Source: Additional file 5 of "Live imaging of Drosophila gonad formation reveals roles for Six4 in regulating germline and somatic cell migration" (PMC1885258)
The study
The embryonic gonads form from primordial germ cells (PGCs) and somatic gonadal precursors (SGPs), which arise in different places and move. The authors film these cells in living, dechorionated fly embryos, wild type and mutant, and ask what the homeodomain transcription factor Six4, which is expressed in SGPs, does in this process.

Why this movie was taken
It shows PGCs in an embryo homozygous for Six4[131], a hypomorphic (reduced-function) allele. PGCs carry eGFP-Vasa, shown in greyscale; SGPs are not labelled. Single panel. Wide-field deconvolution microscopy, 20x objective; each frame is a maximum projection of 30 z sections 1 µm apart. Stacks were taken every 90 s; 321 frames would be about 8 h if each frame is one stack. No clock or scale bar is visible in the first and last frames. The caption mentions a white arrow marking some PGCs. The green strip at the right edge is not explained.

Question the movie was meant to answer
How do PGCs move, and where do they end up, when Six4 function is reduced?

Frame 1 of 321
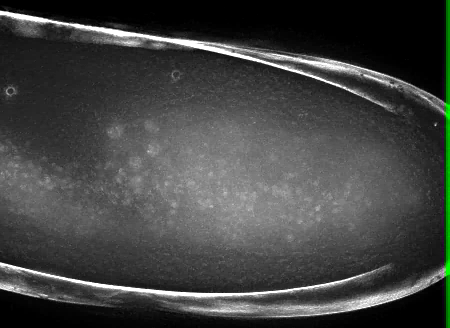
The embryo is at the start of gonad assembly, before its primordial germ cells (PGCs) and somatic gonadal precursors (SGPs) have formed a recognisable gonad. From other work, PGCs arise at the posterior pole, are swept inside with the posterior midgut, and crawl through its epithelium. Lipid-phosphate phosphatases (Wunens) repel them, and an attractant cue dependent on HMG-CoA reductase draws them into the mesoderm. There they split into two groups and meet SGPs, specified in parasegments 10–12. The partners move together as the germ band retracts, then SGPs ensheathe the PGCs and both compact into a round gonad on each side.

Six4 acts in the SGPs, so any PGC defect here would probably be indirect: too few or poorly specified SGPs would offer weaker guidance or adhesion. SGPs are unlabelled, so they must be inferred from PGC behaviour.

At present only a few round, faintly eGFP-Vasa-positive bodies, larger than the surrounding granules, stand out in a loose group beside the central haze; these are probably PGCs, neither aligned nor compacted. The granular haze is probably mostly autofluorescent yolk, which hides deeper PGCs, so their number cannot be judged. The stage is probably extended germ band, but one frame cannot establish that.

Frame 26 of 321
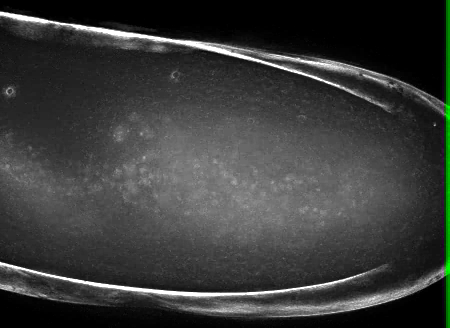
The PGCs are motile at this point, but they are not yet travelling together. Over about 37 min, if each frame is one stack, the outermost PGC jitters around one spot. Its neighbour edges about half a cell width toward it, and a third creeps toward the granular yolk, dims and can no longer be identified. A faint new body appears beside the first two, probably a PGC rising into the imaged depth. Such short, individual shifts suggest cells probing their surroundings or held by weak contacts, though passive tissue movement could also contribute. The lost cell has probably gone deeper or behind the yolk haze; death cannot be excluded.

Bright specks come and go in several PGCs. They may be Vasa-rich germ granules, although overlying yolk granules could look similar.

The yolk granules shift, but the haze keeps its overall outline, so germ band retraction is not evident. With no alignment or compaction yet, it is too early to attribute anything to reduced Six4.

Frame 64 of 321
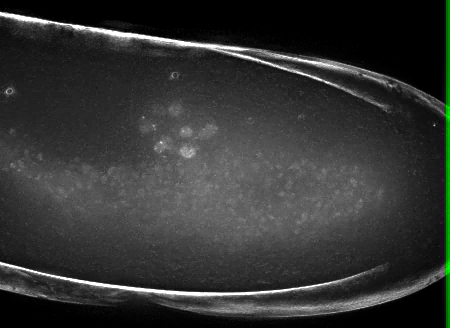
The PGCs now travel as a group and then spread out, probably carried mainly by germ band retraction. Over about 57 min they first draw into a tight, overlapping clump and shift about three to four cell diameters toward the embryo tip in view, probably the posterior. The egg shell stays still, so this is not drift. Meanwhile the yolk withdraws from around them and its outline smooths, consistent with retraction reshaping the gut and mesoderm.

From about frame 51 the clump loosens, and by now six or seven round PGCs can be made out, most separated by gaps. The extra cells were probably overlapping or deeper rather than newly divided. Spreading relative to one another requires active crawling or uneven stretching of the tissue beneath. PGCs may be dispersing along SGPs, as in wild type before coalescence, or poorly held by SGPs lacking Six4 function; this movie alone cannot distinguish these.

Bright specks persist within PGCs clear of the yolk, strengthening the Vasa-granule interpretation.

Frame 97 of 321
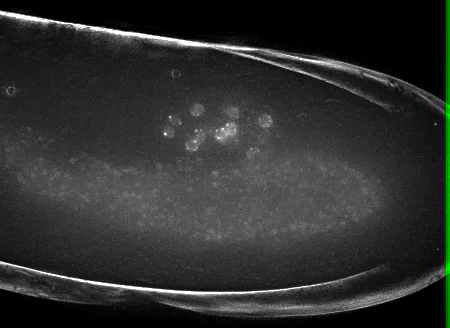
The PGCs keep moving toward the probable posterior tip, but as a lengthening, loose group. Over about 50 min, if each frame is one stack, the leading cell advances roughly four cell diameters and the rearmost less than two. Most of the stretching comes first, while the rear barely moves; later the two ends advance at similar rates. Retracting germ band probably carries the whole group, while local stretching of the mesoderm or crawling spaces the cells out.

Contacts vary too: one trailing pair stays together, and two central PGCs, separate for much of this time, end up touching. The cells remain round, and about ten can now be made out, probably because deeper ones have come into view as the yolk, now smoother in outline, draws back.

In wild type, PGCs also spread along SGPs before coalescing, so this looseness is not yet a Six4 defect. The telling test is whether the group later shortens and compacts.

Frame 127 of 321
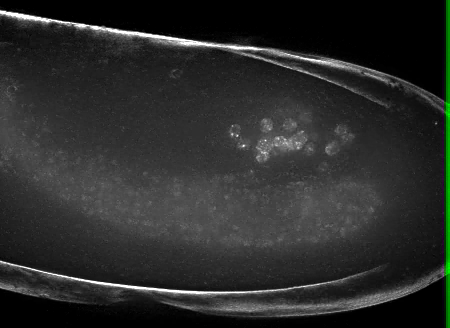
The PGCs are now carried toward the posterior almost as one unit. Over about 45 min, if each frame is one stack, cells at the front, middle and rear advance a similar distance, roughly five to six cell diameters, and the pace nearly doubles after frame 112. Because separated cells keep much of their spacing and speed up together, germ band retraction is the likely driver, rather than each cell crawling alone. Yolk haze rising at the anterior edge of view fits this large-scale reshaping.

Local rearrangement continues within the group. The overlapping central PGCs spread into a row and meet the pair behind, forming an almost continuous chain, probably along a strip of SGPs and so perhaps retaining some SGP contact despite reduced Six4. The apparent single leader resolves into about three cells, probably by unstacking in depth or arrivals from deeper tissue.

Gaps still isolate the leading cells and the trailing pair, and the PGCs remain round, so this is alignment without whole-group compaction.

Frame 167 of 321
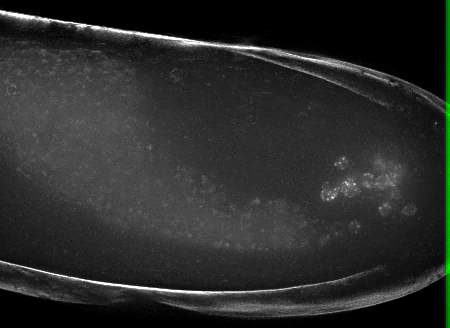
Germ band retraction has probably carried the PGCs round toward the posterior end, and most now form one crowded band. Over about an hour, if each frame is one stack, the rear of the band travels about five cell diameters and slows by roughly a third after frame 154. Yolk meanwhile withdraws from the posterior and fills the anterior dorsal side, so retraction is well advanced.

The gap to the leading cells closes by about frame 147, when the PGCs form a curved arc. The band is only slightly shorter than before, so this is partial gathering; overlap in depth may exaggerate it, especially at the hazier front.

One trailing PGC joins the band. Its former partner outpaces the rear, covering about eight cell diameters, and draws alongside, yet stays separate. At the front, one PGC loses visible contact after frame 160, beside another isolated leader; a third drifts toward the retreating yolk. SGPs with reduced Six4 function may hold these cells poorly, but wild-type embryos also lose some PGCs.

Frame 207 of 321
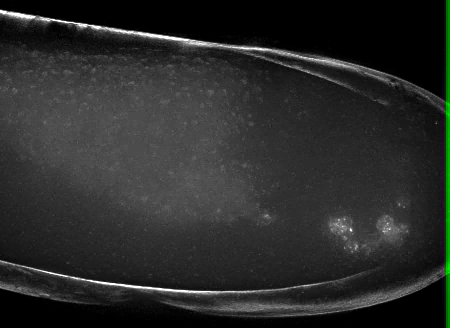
The PGCs now gather into two small clumps rather than one. Over about an hour, if each frame is one stack, the continuous band pulls apart by frame 174: its rear PGCs change from a row into a rounded clump by about frame 194, while its front PGCs, many of them as sharply resolved as those behind, bunch with hazier, deeper cells into a second clump nearer the posterior tip. This resembles coalescence, which in wild type needs SGPs to ensheathe PGCs. Because the second clump takes cells from the same near-side band, one gonad breaking into two patches is the likelier reading; PGCs of the other side may add to its haze. In the companion wild-type film the PGCs round the posterior tip and emerge as one continuous file, so this break could reflect reduced Six4.

Posterior tissue is probably still turning as retraction ends: a solitary dorsal PGC advances about five cell diameters toward the tip while swinging about three ventrally, and the two ventral ones swing anteriorly. One ends beside the rear clump, with dim PGCs bridging to the other clump. The dorsal PGC stays isolated. The PGC beside the yolk travels anteriorly with its withdrawing tip, so it is probably attached to or inside the midgut and lost to the gonad.

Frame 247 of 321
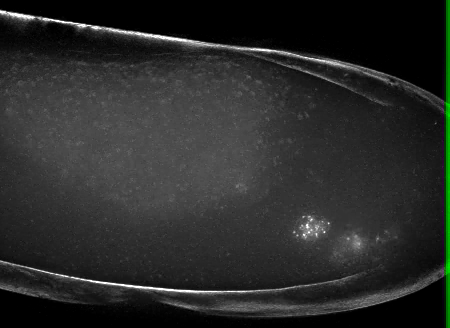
The PGCs now finish sorting into two separate clumps, one compact and one looser, so coalescence can proceed in part despite reduced Six4 function. By about frame 220 the bridge is gone: the ventral PGC beside the rear clump is drawn into it, and most of the dim bridging cells end up with the other clump. The rear clump then stays round, probably ensheathed and held by SGPs.

Both clumps move anteriorly, by one to two cell diameters, then nearly stop after roughly frame 230, consistent with tissue settling at the end of retraction. The gap between them widens as the bridge parts and then stays constant. The second clump becomes dimmer and more diffuse, so it probably lies deeper. Depth alone does not make it the opposite gonad: a split gonad on one side remains likelier, because its cells came from the shared band. In the companion film of labelled SGPs in the same mutant, SGPs also form two separate tight clusters instead of one gonad.

The dorsal PGC swings ventrally but remains outside, beside a fainter PGC that lies just posterior to the second clump. In the companion wild-type film, a similar straggler joins the gonad soon after retraction. The yolk-associated PGC moves dorsally and anteriorly, dims and nearly stops, still consistent with the midgut.

Vasa-positive specks sharpen in the rear clump, perhaps larger germ granules or simply better focus.

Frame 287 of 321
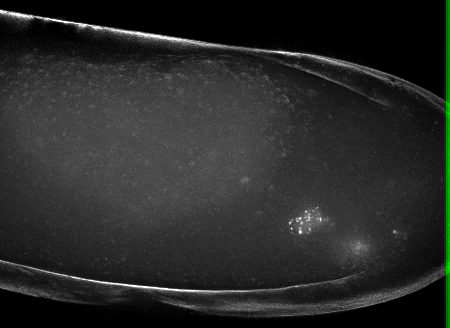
The two gonad-like clumps hold together and have largely stopped travelling, so transport by germ band retraction is probably over. Over about an hour, if each frame is one stack, the rear clump shifts less than a cell diameter and loses no recognisable PGC. Its outline becomes slightly longer and oblique, and its Vasa-positive specks rearrange, so PGCs may still jostle inside, probably within an SGP sheath.

The second clump loses its broad ventral haze and tightens into a smaller spot by about frame 274, either from late compaction or because it lies deeper. Its centre also ends nearly one cell diameter farther from the rear clump, partly because the haze facing that clump fades. The clumps are therefore not drawing together, as they would if the gonad were still to unite.

The outlying posterior PGC never approaches and dwindles to a few specks. It may be sinking out of depth or degenerating, but it remains unrecruited. Reduced Six4 function could explain this, though wild-type embryos also lose PGCs. The yolk-associated PGC is still visible and now holds its place, as expected of a cell lodged in or on the midgut.

The yolk's posterior edge grows rounder, consistent with continuing midgut enclosure.

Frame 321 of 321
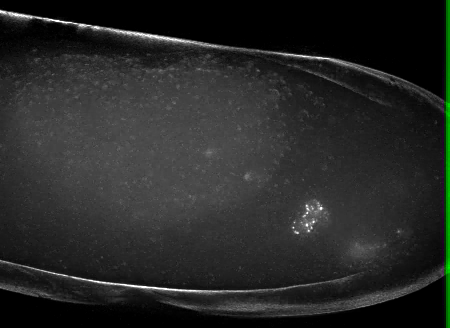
The main gonad-like clump is still remodelling, although it no longer travels. Over about 50 min, if each frame is one stack, it lengthens slightly, turns steeper along the dorsoventral axis and, from about frame 310, develops a shallow waist between two lobes. Its Vasa-positive specks rearrange while its PGCs stay together, so cells are probably shifting within an SGP-supported cluster. Rotation of the whole clump could also contribute. The waist is not evidence of a Six4 defect: in the companion wild-type film the gonad is also long, with two lobes, before it rounds up, and this film stops with the yolk at a comparable stage.

The second clump loses its sharp centre and spreads into a dim haze by the end, so its earlier tightening was probably a change of depth or focus rather than lasting compaction. It stays separate from the main clump.

The posterior outlier remains separate. The yolk-associated PGC also persists to the last frame over the posterior midgut yolk, almost stationary. A second faint body emerges nearby around frame 298 and brightens; it may be another PGC lost to the midgut, or yolk. Thus, with reduced Six4, many PGCs still cluster, but they do so in two patches and recruitment stays incomplete.

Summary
PGCs must leave the gut, meet SGPs in the mesoderm and be ensheathed into two gonads; from other work, Six4 acts on the SGP side. Times assume one frame per 90-s stack. At first the few visible PGCs shift short distances individually beside the yolk. By about 1.6 h (frame 64), six or seven have moved together toward the posterior and loosened again. From then to about 4.2 h (frame 167), they string out, nearly form a chain and round the posterior, probably carried mainly by germ band retraction while local crawling or tissue stretching rearranges them. Between about 4.3 and 5.5 h (frames 174–220), this band breaks into two clumps, probably a gonad split on one side rather than a left and right pair. Both shift slightly anteriorly, then nearly stop by about 5.8 h. Until 8 h the nearer clump holds together but lengthens and gains a shallow waist; the other blurs, probably because it lies deeper, and never rejoins it. A few PGCs stay outside.

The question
Largely answered for this embryo. With reduced Six4 function, PGCs still travel posteriorly with the retracting tissue (frames 64–167), much as in the companion wild-type film, but then gather in two separate clumps (frames 174–321). In wild type the PGCs stay in one continuous file that rounds into a single gonad of about twice the nearer clump's projected area while it is still long, close to the two mutant clumps combined. The companion film of SGPs in the same mutant also shows two separate tight clusters, so PGCs probably follow a split in their SGPs. Recruitment is incomplete too: a dorsal straggler stays outside, where a similar wild-type cell joins, and another PGC leaves with the yolk and stays there to the end (frames 167–321). Remaining Six4 activity, or other factors, still allows local clustering. Limits remain: SGPs are unlabelled here, cells of the opposite side may add to the second clump, this is one embryo of each genotype, and the film ends before the wild-type gonad would have rounded up.

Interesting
1. Vasa-positive specks become brighter and more distinct late in the film, after a dip around frame 187. They also sharpen late in the wild-type film, so this is probably not due to Six4. Germ granules may be enlarging or fusing, or the cells may simply lie shallower and clear of yolk. High-resolution imaging of Vasa with another granule protein, at matched depth, would test this.

2. Between frames 97 and 127, separated PGCs keep much of their spacing and speed up together, covering five to six cell diameters. This suggests tissue transport contributes more than crawling; moderately confident. Co-imaging labelled mesoderm and subtracting its movement would reveal PGC motility, and blocking retraction would test dependence.

3. The band breaks while its cells are turning at the posterior tip (frames 168–174), each part then rounding up separately. SGP clusters with too little Six4 may fail to join, so that tissue turning pulls their PGCs apart while each cluster can still compact; moderate confidence. Filming labelled SGPs and PGCs together in mutant and wild type, through the full depth of the embryo, would show whether the gap lies between parasegment clusters and exclude a left and right pair.

